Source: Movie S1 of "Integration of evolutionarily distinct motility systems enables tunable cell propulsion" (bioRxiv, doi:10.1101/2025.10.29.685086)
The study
M. xanthus has two motility systems, A-motility (gliding, Agl-Glt motor with focal-adhesion-like sites) and S-motility (twitching, type IV pili). The authors use single-cell imaging, automated tracking and simulations to study how individual cells use them.

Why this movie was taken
It illustrates the cluster detection, tracking and classification method. It shows one A⁺S⁻ cell (A-motility intact, no S-motility; ΔpilA in the paper's AglZ-YFP experiments) imaged by TIRF, which detects fluorescence close to the substrate. Grey/white is AglZ-YFP, a cytoplasmic component of the A-motility machinery. Coloured overlays are software tracks of clusters: magenta = classified as static, green = classified as mobile. Single panel, with no printed clock or scale bar. Images were taken every 1 s and shown at 50 frames per second (about 50× real time); the file seems to contain many repeated frames, so the total duration is unsure. The substrate is not stated for this movie.

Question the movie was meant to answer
Where are AglZ-YFP clusters in the cell, and how does each behave relative to the substrate over time?

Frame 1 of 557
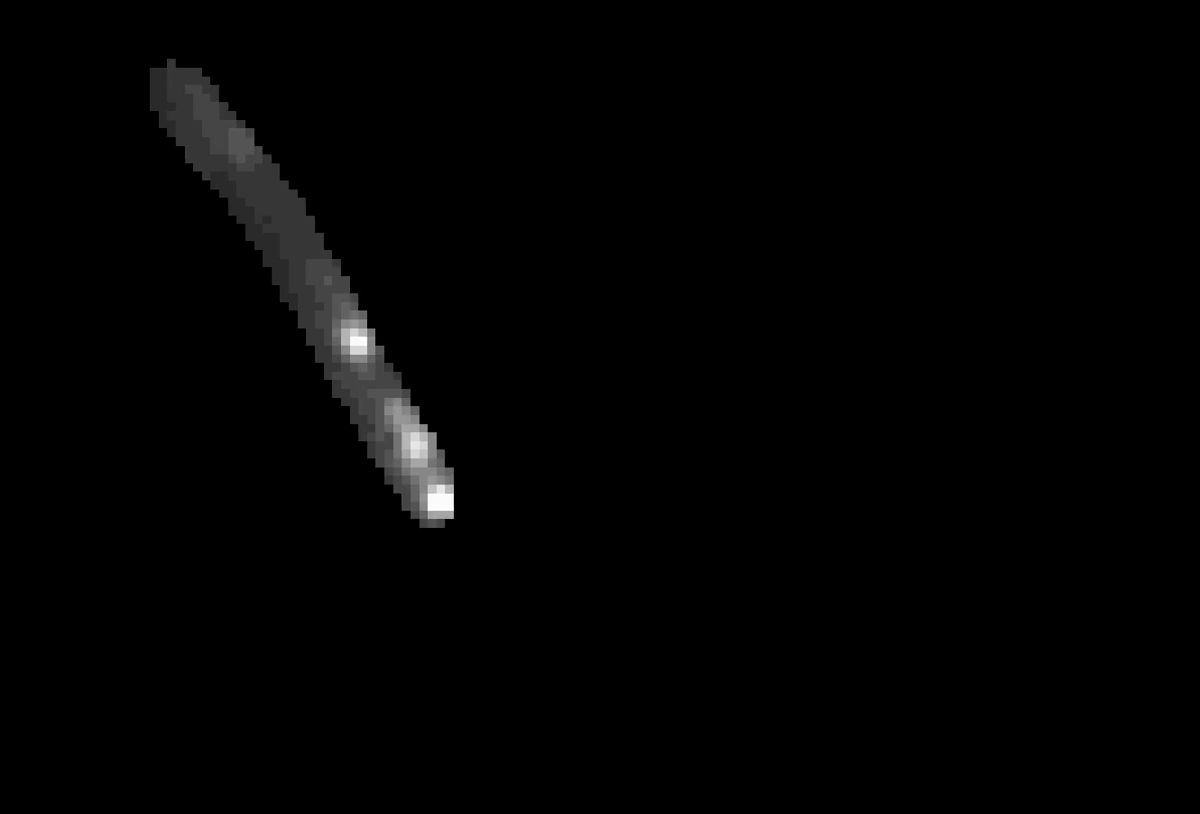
This rod-shaped *M. xanthus* cell is polarised for gliding, with AglZ-YFP concentrated at one pole and in discrete clusters along the body. With no type IV pilus-based motility, any active movement should come from the Agl-Glt machinery. In earlier work, the GTPase MglA, in its GTP-bound form, helps assemble AglZ and the Agl-Glt complex at the leading pole. The proton-driven motor carries complexes rearward, and those coupled to the substrate through the outer-membrane adhesin CglB stay fixed on the ground while the cell is driven forward over them. Near the lagging pole, the MglA-inactivating protein MglB promotes disassembly.

The test here is whether each cluster holds its place on the substrate, as an engaged adhesion should, or moves relative to it, as an unanchored complex might.

AglZ is now most concentrated at one pole, with two distinct clusters and a weaker shoulder in the adjoining half, while the opposite half holds mostly dim, diffuse signal and one faint patch. The bright pole is therefore probably leading, though a single frame cannot show direction. Nor can it show which clusters are engaged: TIRF places them near the substrate, but proximity is not attachment, and no cluster has yet been tracked or classified.

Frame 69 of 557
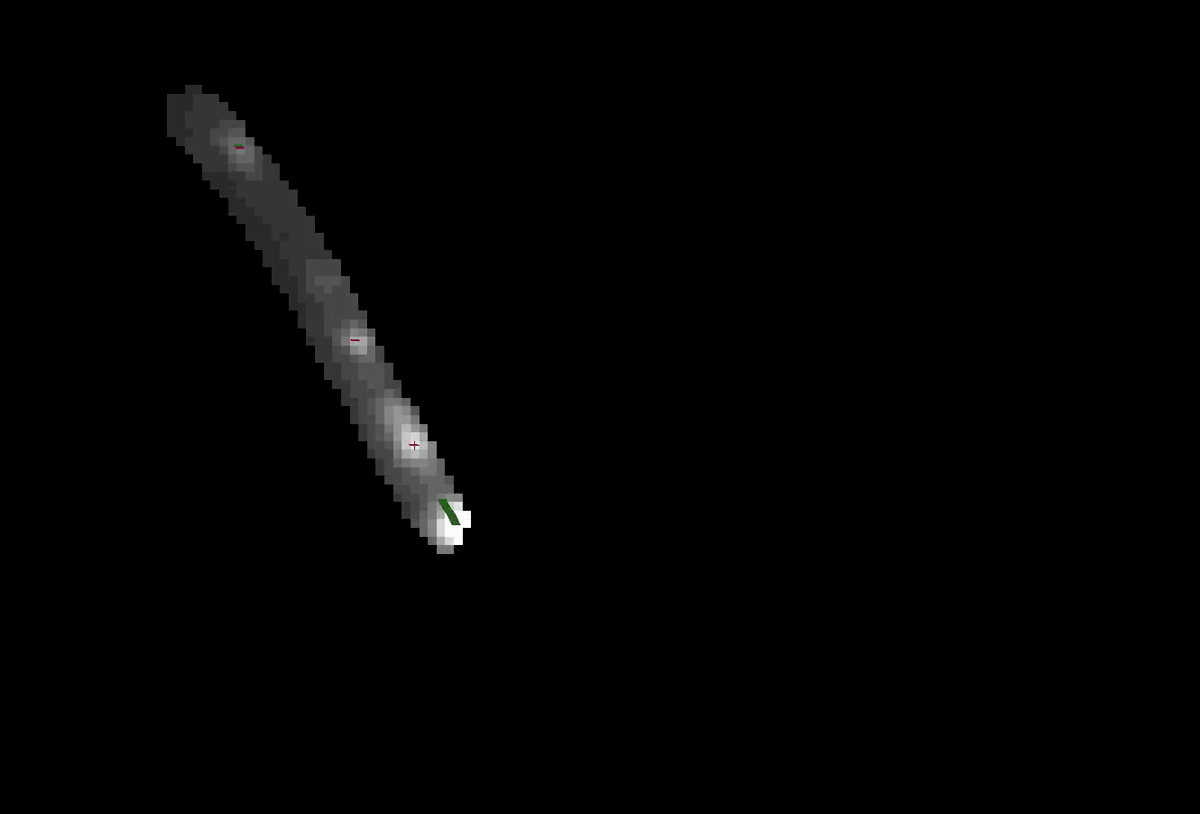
The cell is gliding with its AglZ-rich pole in front, which confirms the suspected polarity: both poles have advanced the same way. The two bright body clusters have meanwhile held their place on the substrate and are tracked as static. In the cell's own frame they have therefore slipped rearward, as expected if the motor pushes the cell forward over anchored complexes.

The leading-pole cluster is classified as mobile because it travels with the advancing pole. It is probably a polar pool of AglZ, perhaps supplying new complexes, but none has visibly split off.

The faint patch near the lagging pole also barely moves over the ground, despite a mixed classification, and the pole is closing in on it. The mid-cell cluster stays put but fades steadily. Bleaching alone fits poorly, since the next cluster forward brightens before dimming. AglZ may be leaving the mid-cell site, or the site may be lifting out of the TIRF field.

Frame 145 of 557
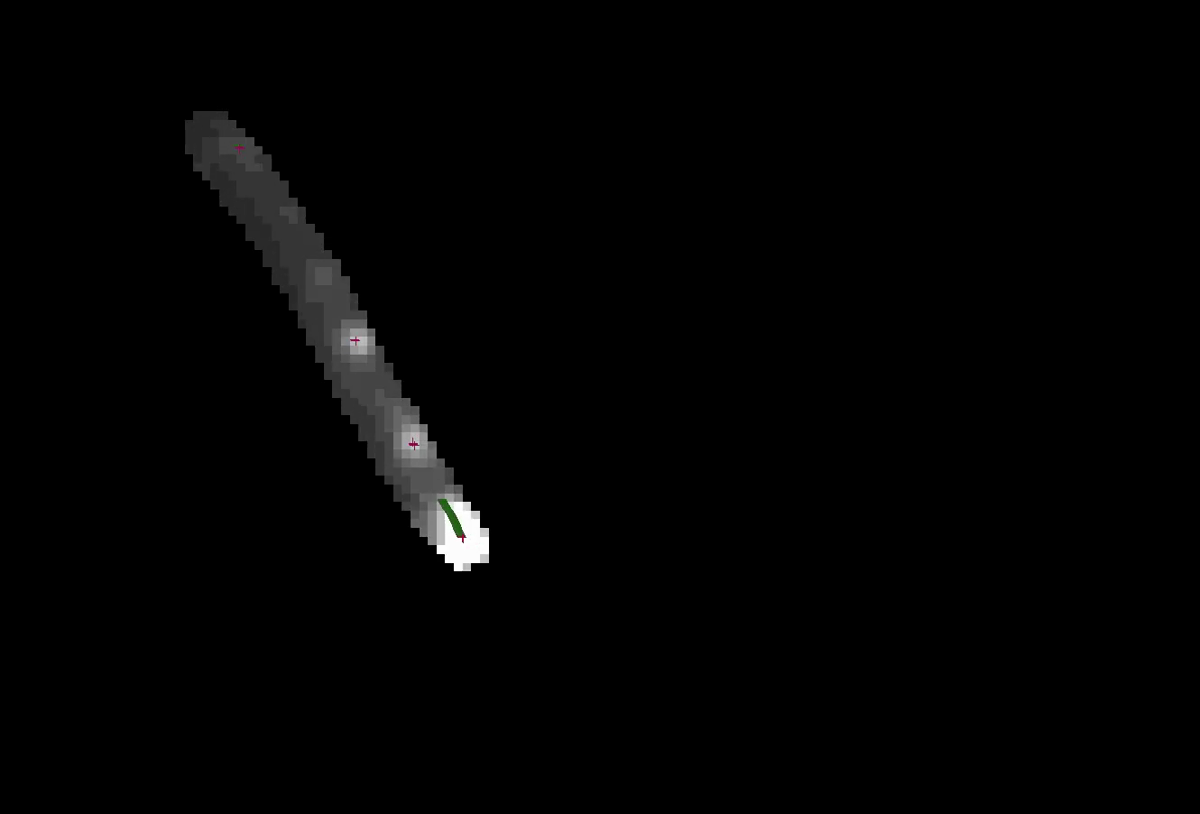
The cell keeps gliding over AglZ-YFP sites that stay fixed to the ground. Both poles have advanced again, while the two bright body clusters have held their substrate positions and remain classified as static. An untracked faint patch behind mid-cell also stays put.

The mid-cell cluster dims further, then recovers in place, so its earlier fading was not the start of its loss. Bleaching cannot explain the recovery. AglZ may be exchanging at a persistent site, or the membrane there may have moved away from the substrate and back. The rearmost patch nearly disappears as the lagging pole closes in, consistent with disassembly there, though MglB is not imaged.

At the leading pole, the AglZ signal broadens. Its track, mobile until now, has just turned static as the front edge continues forward. Part of the polar pool may be engaging the substrate as a new adhesion, but the signal is saturated and no separate cluster is visible yet.

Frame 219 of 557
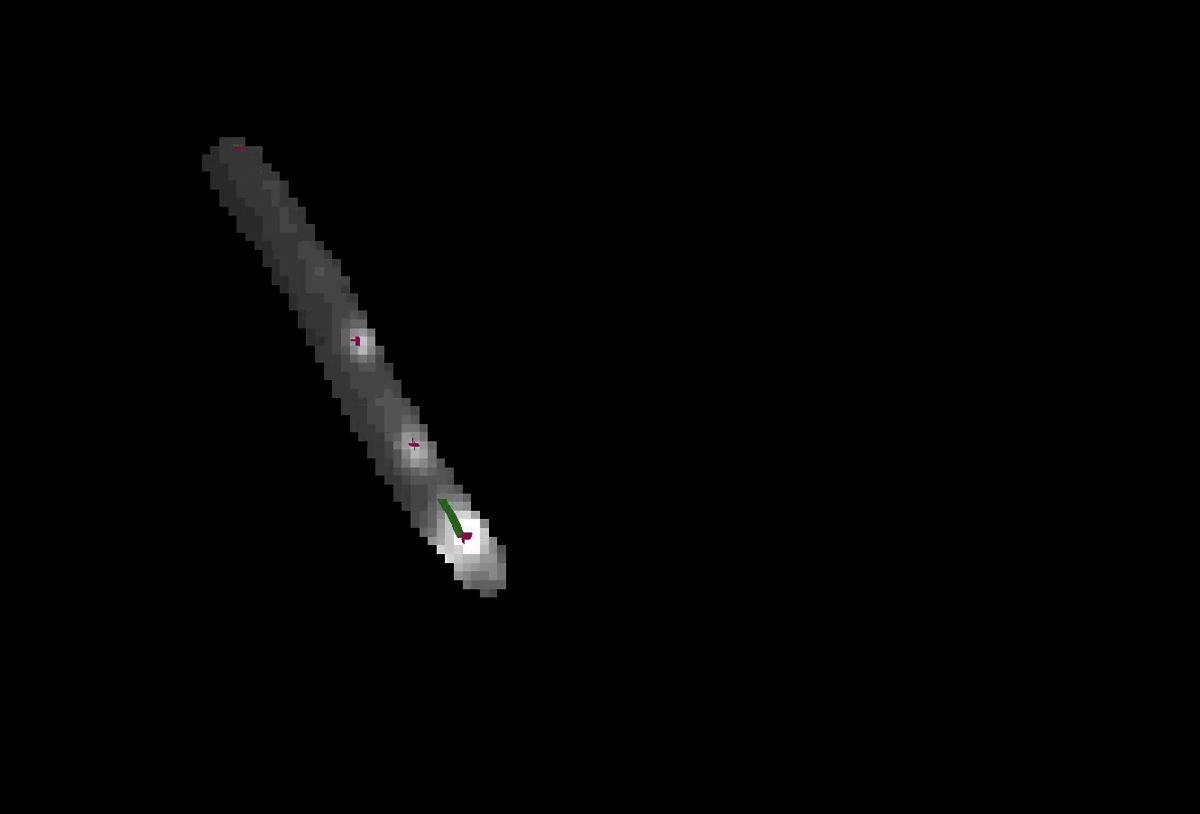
The leading pole appears to be laying down a new adhesion. The brightest AglZ-YFP no longer travels with the pole: its track stays static while the front edge slides on, leaving a dimmer, but still AglZ-enriched, tip ahead of it. This strengthens the earlier suggestion that polar AglZ supplies new complexes. Probably, complexes assembled at the pole have coupled to the substrate, and the motor now drives the cell forward past them.

Only part of the pool is kept, because the saturated area first peaks and then shrinks by more than half as its front portion dims in place. That AglZ has probably dispersed into the cytoplasm, though lifting of the tip out of the TIRF field could add to the dimming. Neither would explain why the remaining bright signal holds its place on the ground.

The two older body clusters also remain fixed. The mid-cell one brightens and then dims, while the next one forward dims and partly recovers. These unsynchronised changes favour local AglZ exchange or local membrane height over bleaching.

The advancing lagging pole reaches the rearmost site, whose AglZ patch was already lost in the background before the pole arrived, consistent with disassembly there. The untracked patch behind mid-cell also fades.

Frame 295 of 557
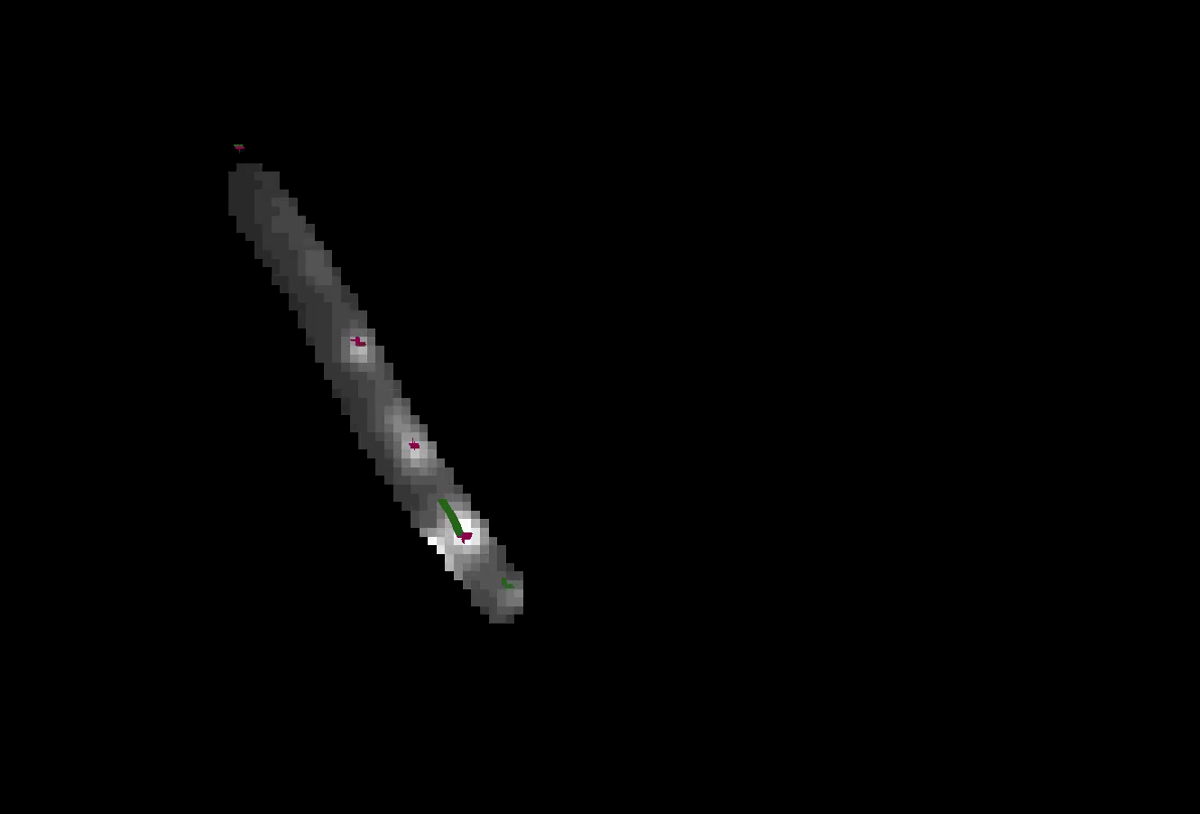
The cell has now separated its new adhesion from the pole, and the leading pole is starting to gather AglZ-YFP again. The bright cluster stays static on the substrate while the front edge glides well past it, so a dimmer stretch of cell now separates it from the tip. That strengthens the reading of a pole-assembled complex that engaged the ground. Its saturated core shrinks, and bright signal persists at the opposite flank, perhaps a second, untracked site.

At the tip, a small AglZ patch brightens and creeps forward with the pole, and is classified as mobile. It probably marks the next polar assembly, not yet anchored; recruitment from the cytoplasm or the tip settling closer to the substrate could both explain its brightening.

Both older body clusters hold position, the forward one gaining a faint shoulder behind it. The lagging pole has passed the rearmost site, leaving its track outside the cell with no detectable AglZ. The patch behind mid-cell has not disappeared, so its earlier fading was not its loss.

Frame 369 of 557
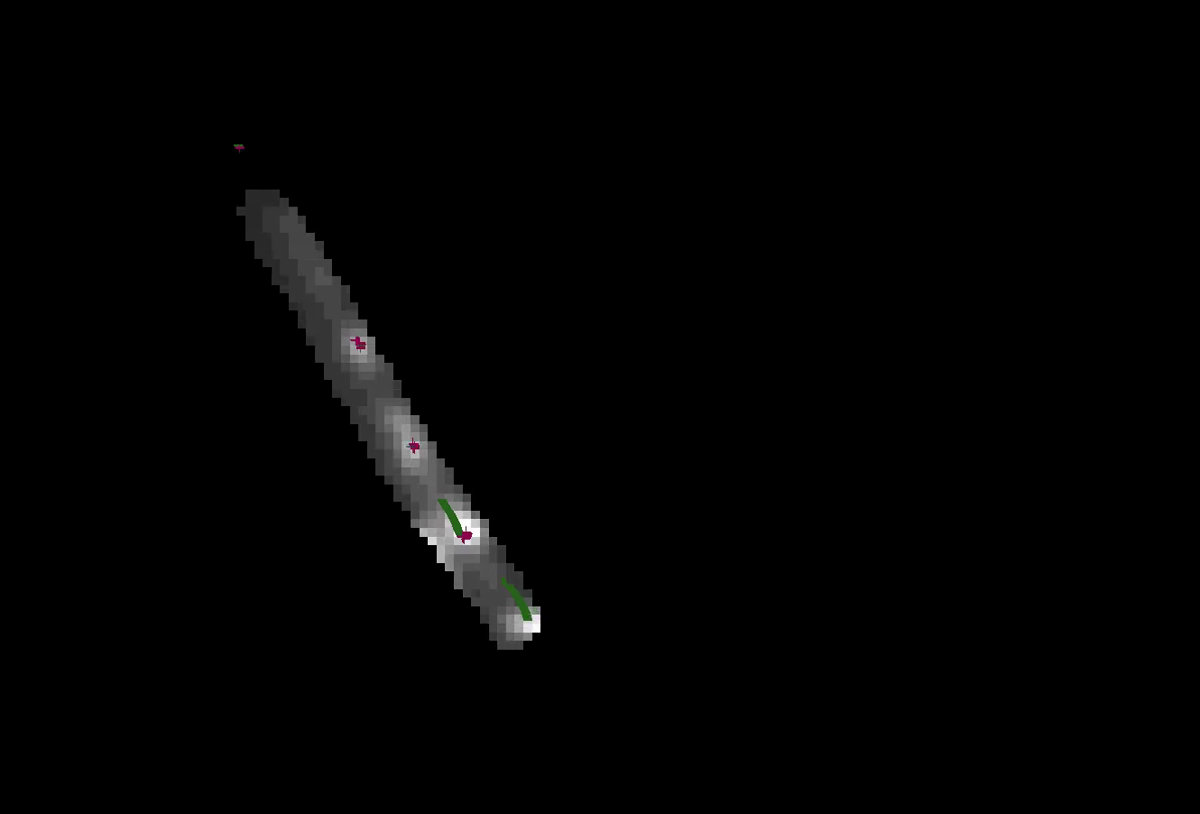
The leading pole is rebuilding its AglZ-YFP pool while the adhesion it left behind stays anchored. The tip patch, still faint at first, brightens sharply and then stays strong despite fluctuating. Its track lengthens forward with the pole and remains mobile, so AglZ can cluster here without being fixed to the ground. This supports a repeating cycle in which complexes gather at the pole and engage later, though this second cluster has not yet engaged. Recruitment of AglZ is the likely cause of the brightening, but the tip settling closer to the substrate could contribute.

Both poles advance by similar amounts, while the recently formed adhesion and both older body clusters hold their ground. The bright signal on the opposite flank behaves differently: its peak begins to creep rearward along the cell outline, by about 2% of a cell length, as the cell moves forward. It may be a loosely coupled complex that the motor drags backward, but AglZ fading at one spot and rising at the next, or a neighbouring cell's signal at the outline, could look the same. The mid-cell cluster brightens slightly and then returns to its starting level, and the faint patch behind it stays barely above the diffuse signal; neither change establishes disassembly.

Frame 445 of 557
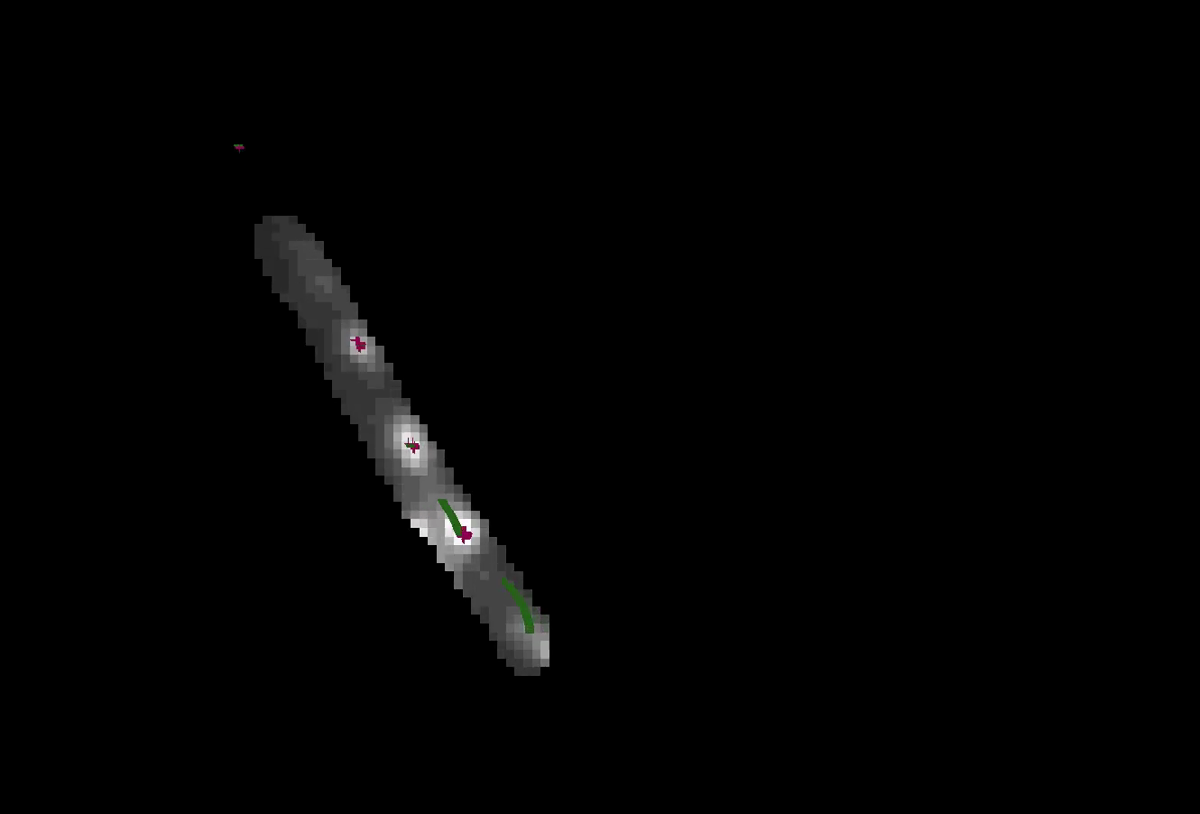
The leading pole loses much of its concentrated AglZ-YFP without leaving a clear new adhesion. The tip patch drops sharply, spreads into a weak patch, then partly recovers at the extreme front edge. Its mobile track lengthens at only about half the pole's pace and falls behind the advancing tip, but no distinct static cluster remains there. Polar complexes may have dispersed before engaging, or the tip may have lifted in the TIRF field. Either way, polar accumulation did not lead directly to a strong adhesion here, which tempers the earlier idea of a regular assemble-then-engage cycle.

Gliding continues at nearly the same pace, with both poles advancing equally over the three tracked sites behind the tip, including the former mid-cell one, now in the rear third. The untracked flank signal keeps creeping rearward over the ground, by a further 2-3% of a cell length, so it does not behave like these fixed sites. It may be slipping under motor force, or it may not belong to this cell.

The site just behind the newest adhesion brightens progressively and becomes more compact, despite brief mobile labels with almost no displacement. AglZ recruitment to this old site is plausible, as is closer membrane contact; transfer from the pole is not shown.

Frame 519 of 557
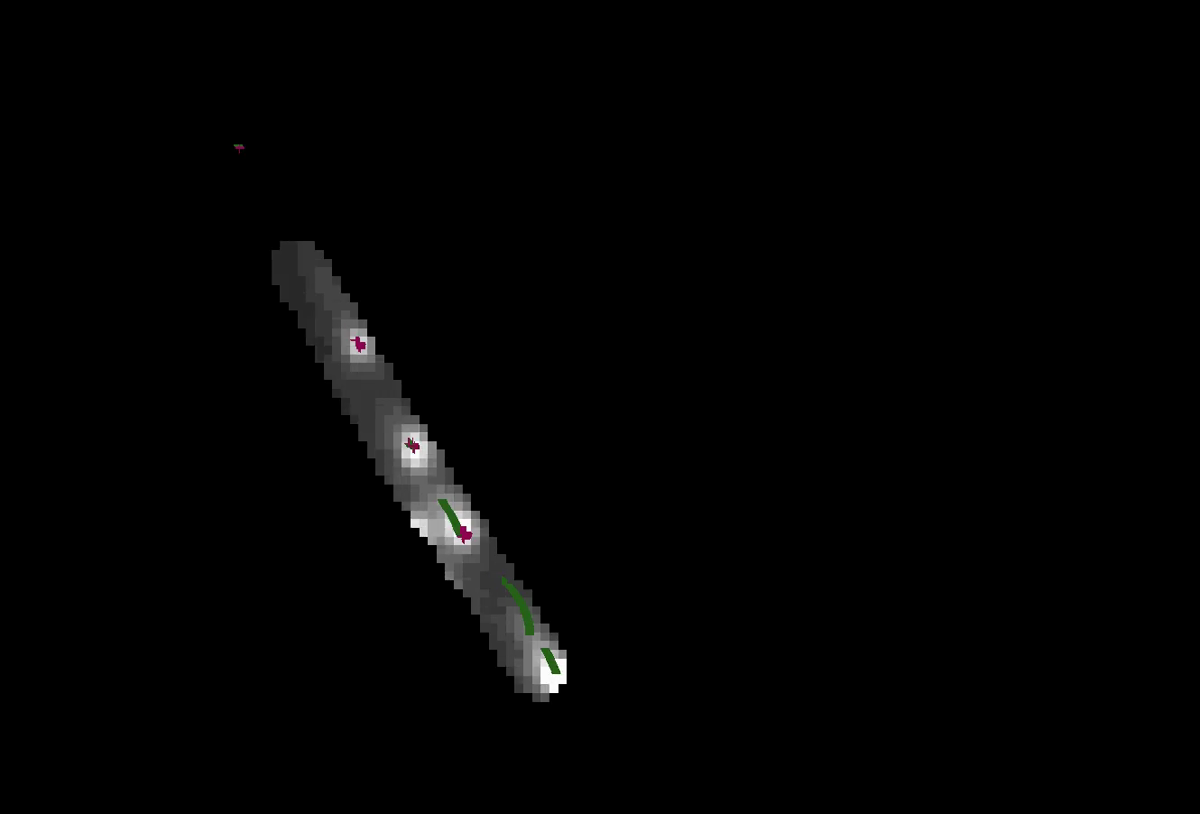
The leading pole quickly reloads with AglZ-YFP, so the earlier loss was a pause and not the end of polar assembly. A compact cluster brightens abruptly at the extreme tip, then enlarges and stays bright as it advances with the pole. The software starts a new mobile track for it, although it may be the same polar pool detected again. AglZ recruitment probably drives the brightening, perhaps helped by the tip settling closer to the substrate. The cluster has not yet anchored.

A weak AglZ haze remains where the previous polar track ended. It keeps its ground position and steady low brightness while the pole moves on, so a small part of that pool may have stayed behind, but no distinct adhesion has formed.

Both poles advance equally while the three body clusters hold their ground. The flank signal, which had been creeping rearward, now nearly stops. The rearmost of the three clusters brightens and then dims, and the next one forward peaks later. This staggered timing again favours local AglZ exchange or membrane height changes over bleaching. The lagging pole is closing on the rearmost cluster, which has not disassembled.

